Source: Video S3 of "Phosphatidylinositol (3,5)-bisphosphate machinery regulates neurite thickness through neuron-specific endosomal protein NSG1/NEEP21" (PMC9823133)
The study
The authors lower or perturb PtdIns(3,5)P2, a lipid of endosomes and lysosomes made by the kinase PIKfyve, in cultured neurons and neuron-like cells. They examine neurite shape and NSG1, a neuron-specific membrane protein of endosomes.

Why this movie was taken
It follows NSG1 live while PIKfyve is inhibited. CAD cells (a mouse neuronal line) were transfected with mCherry-NSG1, differentiated by serum withdrawal for 24 hours, and treated with 1.6 µM YM201636, a PIKfyve inhibitor. The one channel, in greyscale, is mCherry-NSG1; bright spots are NSG1-carrying vesicles. Confocal imaging, one frame per minute; the printed clock runs from 00:00 to 22:00 (min:s). The methods say such recordings began 30 min after inhibitor addition, so 00:00 is not an untreated state. Scale bar 5 µm.

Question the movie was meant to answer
Do the appearance and distribution of NSG1 vesicles change over time during PIKfyve inhibition, and if so, how?

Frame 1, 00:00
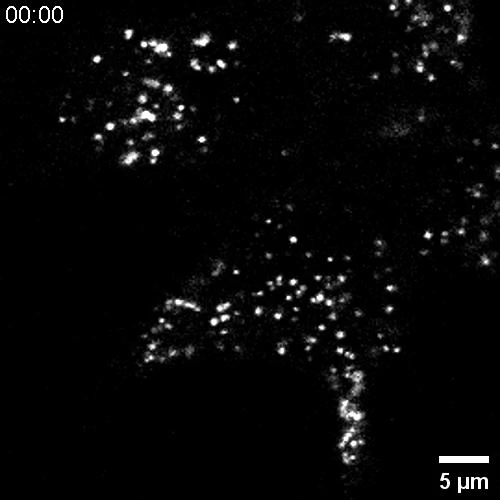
These CAD cells sort membrane proteins through endosomes, and mCherry-NSG1 marks part of that traffic. In neurons, NSG1 is found at the trans-Golgi network and in endosomes, affects recycling of receptors and adhesion proteins, and flows from the cell surface through early and late endosomes to lysosomes, with a half-life under two hours (PMC5585371). That flow depends on membrane identity: PIKfyve converts PtdIns3P to PtdIns(3,5)P2, which supports fission, tubule retrieval and ion balance in late endosomes and lysosomes. Without it, these compartments typically swell into vacuoles in many cell types. YM201636 therefore tests whether NSG1 carriers enlarge, cluster or change place as the lipid falls.

About 30 minutes into inhibition, NSG1 still sits mostly on separate, compact carriers, typically about 0.45 µm across at half height and scattered through the cell bodies, with some short chains or elongated structures that could be tubules or adjoining vesicles. That width is close to what a confocal microscope can resolve, so true sizes may be smaller. The central cell packs carriers densely into a process, probably a neurite, where some signal curves around darker centres up to about a micrometre wide. Those could be early swollen endosomes with NSG1 on their limiting membrane, or simply crowded vesicles. No large vacuoles are evident, and without an untreated frame the inhibitor's effect so far cannot be judged.

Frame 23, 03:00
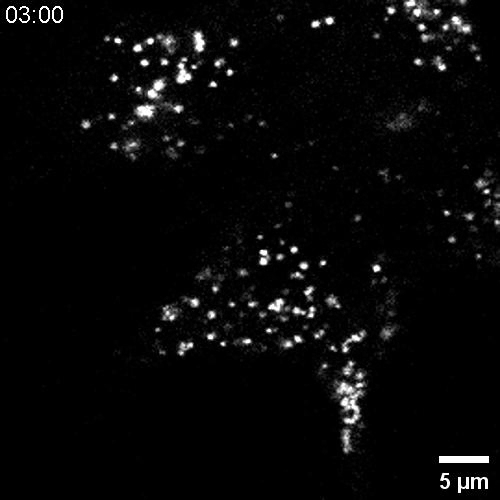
NSG1 carriers are still being moved actively: within each cell the pattern of vesicles is rearranged from one minute to the next, while the cells hold their general outlines. At 02:00 several carriers briefly line up in a straight row through the central cell body, and the row is gone by 03:00, which would fit transport along a microtubule, though one-minute sampling is too coarse to follow individual vesicles. So inhibition has not obviously stalled motility by now.

In the neurite, NSG1 now outlines a clear ring a little under 2 µm across, with a dark centre of roughly 1 µm. This strengthens the earlier suggestion of a swollen endosome with NSG1 on its limiting membrane, as expected when PtdIns(3,5)P2 loss impairs fission and ion balance. Crowded vesicles around a gap could still look similar, and the ring must persist to be convincing.

Most carriers in the cell bodies remain compact, but their typical width has edged up from about 0.46 to about 0.5 µm since 00:00. That could be the start of a general enlargement and is too small to settle yet.

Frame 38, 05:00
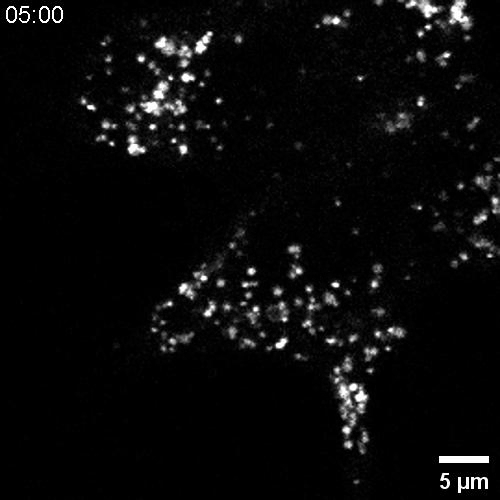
NSG1 carriers keep remixing within each cell while staying mostly compact, so about 35 minutes into inhibition the endosomal system is still dynamic and not grossly vacuolated. Their typical width is unchanged since 03:00, near 0.5 µm, although carriers wider than 0.7 µm are becoming more common. The neurite ring does not pass the persistence test: by 04:00 crowded carriers occupy its place, and by 05:00 they form looser strings, with two roughly parallel rows toward the far end of the filled stretch. The earlier case for a swollen endosome there is therefore weakened; vesicles packed around a gap explain it as well, although a real vacuole could have moved or left the focal plane.

A better candidate is now in the central cell body, where NSG1 faintly outlines a round profile nearly 2 µm across, with a hint of it at 04:00. Its dim rim, dotted with brighter carriers, would fit an enlarged late endosome with diluted NSG1 and small vesicles docked or lying nearby. It need not have formed now: dim signal brightens through the whole field at 04:00, and a diffuse patch lay near this spot at 01:00 and 02:00, so an existing compartment may have come into focus. The neurite remains densely stocked, with no large net shift of carriers between it and the cell body.

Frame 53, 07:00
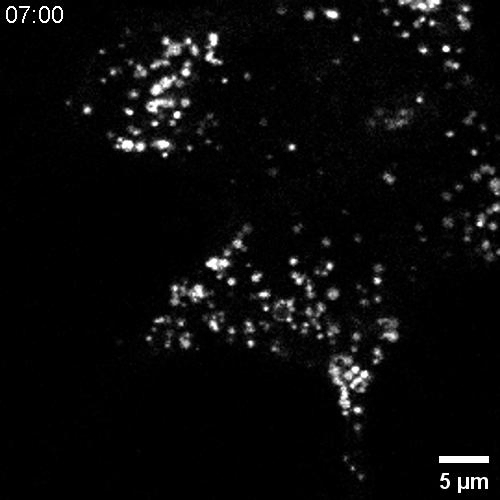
The central cell most likely now has one genuinely enlarged endosome. The faint NSG1 profile in its cell body has kept its round form, nearly 2 µm across, through 05:00, 06:00 and 07:00, shifting less than about 1 µm while the smaller carriers around it rearranged. Such persistence is hard to get from chance crowding and fits a slow, swollen compartment with sparse NSG1 on its limiting membrane, plus brighter vesicles docked or adjacent. It has not clearly grown over these two minutes.

In the neurite, NSG1 carriers have drawn back toward the cell body. The far end of the dense stretch is already thinning at 06:00, and by 07:00 the stretch ends roughly 4 µm closer to the cell body than at 05:00. A few small carriers farther out suggest the process itself remains. Net retrograde transport is probable, though focus could contribute. At the neurite base the carriers now gather around dark centres of up to about 1 µm, either new swollen endosomes or packed vesicles. Elsewhere carriers hold a typical width near 0.5 µm, so the slight widening since 00:00 has neither reversed nor advanced much.

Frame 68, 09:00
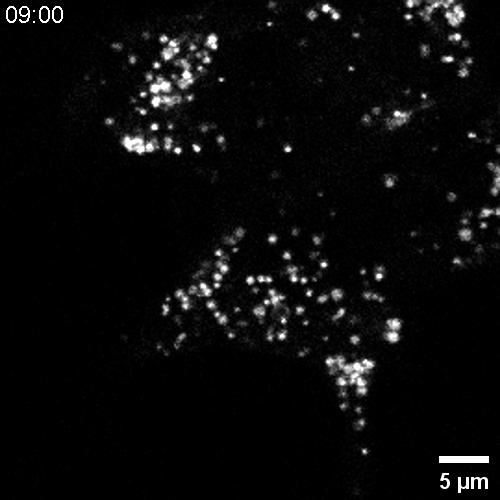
NSG1 carriers in the neurite stay gathered near its base, so the retreat noted at 07:00 was not a one-frame fluctuation. At 08:00 they lie along the two sides of the taper, and by 09:00 they pack into a compact cluster with only a few farther out. The dark centres seen there are not maintained, which favours crowded vesicles over swollen endosomes at that site. The opposite corner of the cell also loses carriers, so inward transport may be broader, though some could have left the focal plane.

The faint round endosome is hard to separate from neighbours at 08:00 but is visible again at 09:00 in nearly the same place, without clear growth. At the cell margin just above the neurite, an arc of NSG1 becomes a ring about 2 µm wide, then two bright bodies of about 1.5 µm each. Clustering or fusion could produce these; true fission of one compartment cannot be shown. Most carriers remain under 0.6 µm across, but about one in five is now wider than 0.7 µm, against almost none at 00:00, so a tail of larger NSG1 compartments is building up.

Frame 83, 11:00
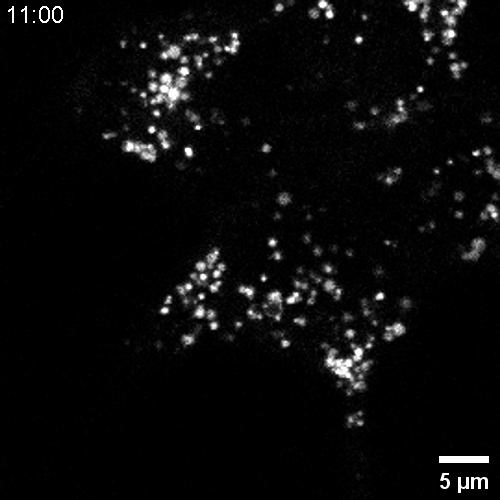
NSG1 carriers are now enlarging across the field. Their typical width reaches about 0.6 µm at 11:00, against 0.46 µm at 00:00, in both the central and the upper cell. Single carriers also carry more NSG1 signal, which blur alone would not give. This fits endosomes that fuse or swell faster than they divide, as expected when PtdIns(3,5)P2 falls, though the cause is not shown here.

The large endosome in the central cell body persists rather than expanding. By 11:00 NSG1 outlines it again as a dim rim just under 2 µm across, within about 0.6 µm of its 09:00 position, with brighter carriers against its upper side that could be docked, fusing or merely adjacent. Six minutes of stability supports a swollen late endosome, although NSG1 alone cannot identify the compartment.

In the neurite, carriers continue to thin out distally: the farthest obvious group lies about 3 µm closer to the cell body than at 09:00, while the crowd at the base spreads into a band at 10:00 and then repacks slightly inward. Continued net retrograde traffic is probable, but loss of focus or fading of distal carriers remains possible.

At the nearby margin one bright round body about 1 µm wide remains at 10:00 and 11:00 with smaller units beside it, so that site may hold an enlarged endosome as well as clustered vesicles.

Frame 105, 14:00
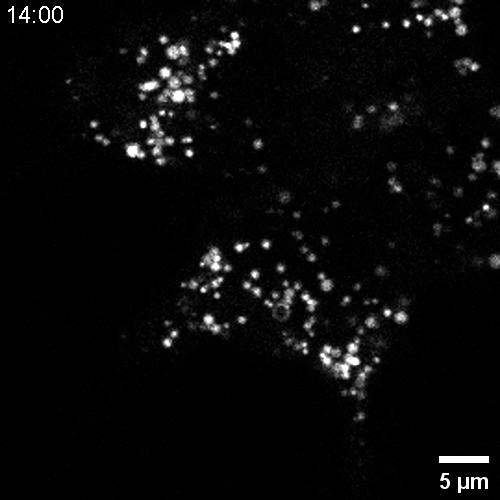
The enlarged endosome in the central cell body now looks more convincingly like a single vacuole-like compartment. Its dim NSG1 rim encloses a dark lumen at 12:00 and again at 14:00, stays about 1.7 to 2 µm across, and drifts less than 1 µm. The brighter carriers capping it at 11:00 rearrange and partly move off, yet the ring remains, so they do not form its outline. Its steady size argues against progressive swelling here, although membrane could be entering and leaving at equal rates.

The neurite has not become a one-way route: at 12:00 single small carriers appear up to about 6 µm beyond the farthest group seen at 11:00, then are gone by 13:00. This weakens the earlier reading of steady retrograde clearance; traffic is probably bidirectional, though these carriers could have come into focus. The neurite base stays crowded, loosening after 12:00.

Carriers elsewhere keep the enlarged size reached by 11:00, near 0.6 µm, without clear further growth in these three minutes, and they remain mobile. The round body at the margin above the neurite persists at about 1 µm, which favours an enlarged endosome over a passing cluster.

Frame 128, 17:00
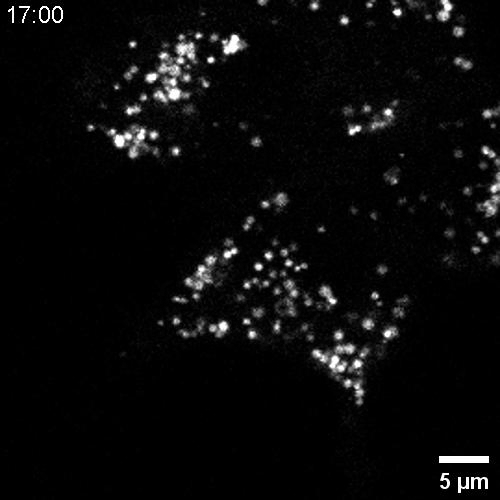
NSG1 carriers in the central cell are redistributing along its margin. A clump near one side loosens from 15:00, and by 17:00 carriers form a broken file about 12 µm long beside that edge, away from the neurite. This would fit traffic on microtubules near the cortex, although a change in cell shape or focus could also align them. At the file's far end, a dim round body about 1.3 µm wide, in place since 11:00, brightens while staying almost still; it could be a second enlarged endosome filling with NSG1, or a tight cluster.

The established vacuole-like compartment keeps its place and its size near 2 µm. Its rim dims at 16:00 and is uneven at 17:00, with brighter carriers against it, so docking is possible but fusion is not shown.

At the neurite base, carriers string out single file at 16:00, then end about 2 µm closer to the cell body by 17:00. This supports back-and-forth traffic over steady clearance.

The general enlargement continues slowly: carriers are typically a little over 0.6 µm across, and more than a third now exceed 0.7 µm. These are modestly swollen endosomes, not a cell filled with large vacuoles.

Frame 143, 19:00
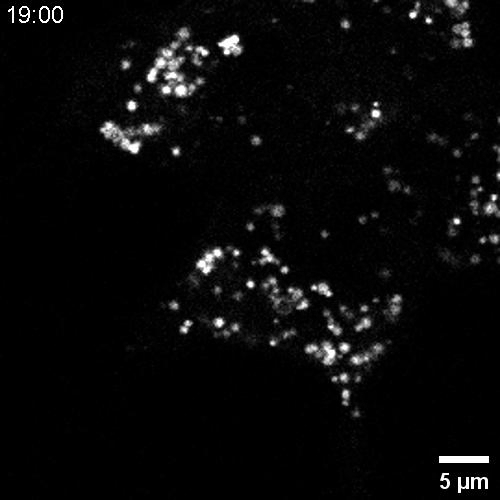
The enlarged endosome in the central cell body now shows its membrane most clearly. At 18:00 NSG1 forms a thin, nearly unbroken rim about 1.9 µm across around a dark lumen, so one swollen compartment explains it much better than a ring of vesicles. By 19:00 brighter carriers crowd its upper edge again and the rim fades, but it has barely moved or grown. Recurrent contact with small carriers fits docking; delivery of membrane is not shown.

The file of carriers along the margin was transient: it breaks up at 18:00, and by 19:00 most of what remains is a compact clump. The dim body at its far end drifts about 1 µm inward without brightening further, yet keeps its round form and size, which a loose cluster would not be expected to do. It shows no dark lumen, but a swollen endosome holding NSG1 on internal membranes would also look filled, so a second enlarged endosome remains likely.

In the neurite, small carriers reach about 3.5 µm farther out at 18:00, then partly draw back, again supporting bidirectional traffic. Carriers in the upper neighbouring cell also gather into tighter groups. Clustering and remixing therefore go on among carriers that are now typically just over 0.6 µm across, larger than at 00:00, rather than replacing enlargement.

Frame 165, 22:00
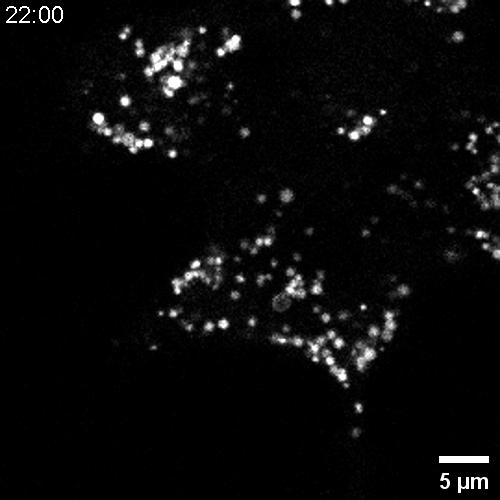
The NSG1 carriers end the recording clearly larger than they began. Typical width is now 0.65 to 0.7 µm against 0.46 µm at 00:00, and nearly half exceed 0.7 µm, where almost none did. The upper neighbour has changed most. Narrow carriers remain in focus beside wide ones, and single carriers hold more signal than at 00:00, so blur is unlikely to explain it; fusion or swelling with too little fission would.

The largest endosome in the central cell is by contrast stable and slow. NSG1 outlines it at every minute here, just under 2 µm across and displaced by less than 0.5 µm. At 20:00 a row of carriers about 4 µm long reaches toward its rim, then breaks up by 21:00 without visibly brightening or enlarging it, so contact is likely but cargo delivery is not shown.

Carriers remain mobile. At 21:00 they form a straight file about 5 µm long at the neurite base, probably along a microtubule; by 22:00 it has shortened, while two lone carriers lie farther out, the farthest about 2 µm beyond its 19:00 counterpart. In the upper neighbour, a packed cluster opens into a string along the cell edge, so clustering is reversible.

By about 52 minutes of inhibition, then, enlargement is general but modest, with one convincing large vacuole. Attributing it to PtdIns(3,5)P2 loss requires untreated cells.

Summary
CAD cells carry mCherry-NSG1 on mobile endosomal vesicles. PIKfyve makes PtdIns(3,5)P2, and in other cells losing this lipid impairs fission and leaves lysosomes fewer and larger (PMC8610251). At 00:00, about 30 minutes into inhibition, NSG1 marks many small, separate carriers and densely fills about 10 µm of one neurite. Over the next 22 minutes the carriers enlarge gradually in the cells in view: typical width rises from about 0.46 µm to between 0.65 and 0.7 µm, with the clearest gain around 11:00, and the share wider than 0.7 µm goes from about 2% to nearly half. From 05:00 the central cell also shows a slow, round compartment, just under 2 µm across, whose thin NSG1 rim around a dark lumen is clearest at 18:00 and 22:00. It persists without obvious growth. The neurite loses carriers after 05:00; by 11:00 they crowd its base and by 22:00 only two lie farther out, although brief excursions indicate traffic in both directions. Clusters and files repeatedly form and disperse.

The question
Yes, both appearance and distribution change. The main change in appearance is progressive enlargement of NSG1 vesicles: they become larger, rounder and more distinct, without widespread giant vacuoles. The change is gradual, includes unsaturated carriers, and comes with more signal per carrier; narrow carriers and the sharp ring at 22:00 also argue against blur alone. In distribution, the dense neurite population has contracted by roughly 8 µm toward the cell body by 22:00, where focus or cell movement could contribute.

This movie has no untreated or pre-inhibitor frame, but its companions help. In the movie of cells without inhibitor (Video S1), carriers stay near 0.45 µm for 5 minutes; under apilimod (Video S4) they grow from about 0.64 to nearly 1 µm in 24 minutes. Two inhibitors with the same effect make PIKfyve loss the probable cause of enlargement, although the untreated movie is much shorter and shows different cells. No such comparison supports assigning the neurite depletion to the inhibitor.

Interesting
First, the small carriers grow while the largest ring does not. Small endosomes may be fusing with one another or taking up fluid faster than they divide, while the ring is already at a steady size (high confidence in the difference, low in its cause). The ring may predate 05:00, since it became visible as dim signal rose through the whole field. Faster imaging with LAMP1 or Rab7 and photoactivatable NSG1 would show fusion and exchange with the carriers that repeatedly touch its rim.

Second, a dimmer round body roughly 1.3 µm wide, beyond the upper edge of the central cell's main carrier field, stays within about 1.5 µm of one place from 11:00 to 22:00 and keeps its size. It is probably another enlarged endosome (moderate confidence), with no dark lumen, perhaps because NSG1 lies on internal membranes. Super-resolution or z-stacks would test this.

Third, carriers leave the neurite while some still travel outward. Reduced anterograde entry, stronger dynein transport or neurite retraction could explain this (moderate confidence in the depletion, low in its cause). Kymographs with a membrane marker, vehicle controls, dynein inhibition and inhibitor washout would distinguish these.

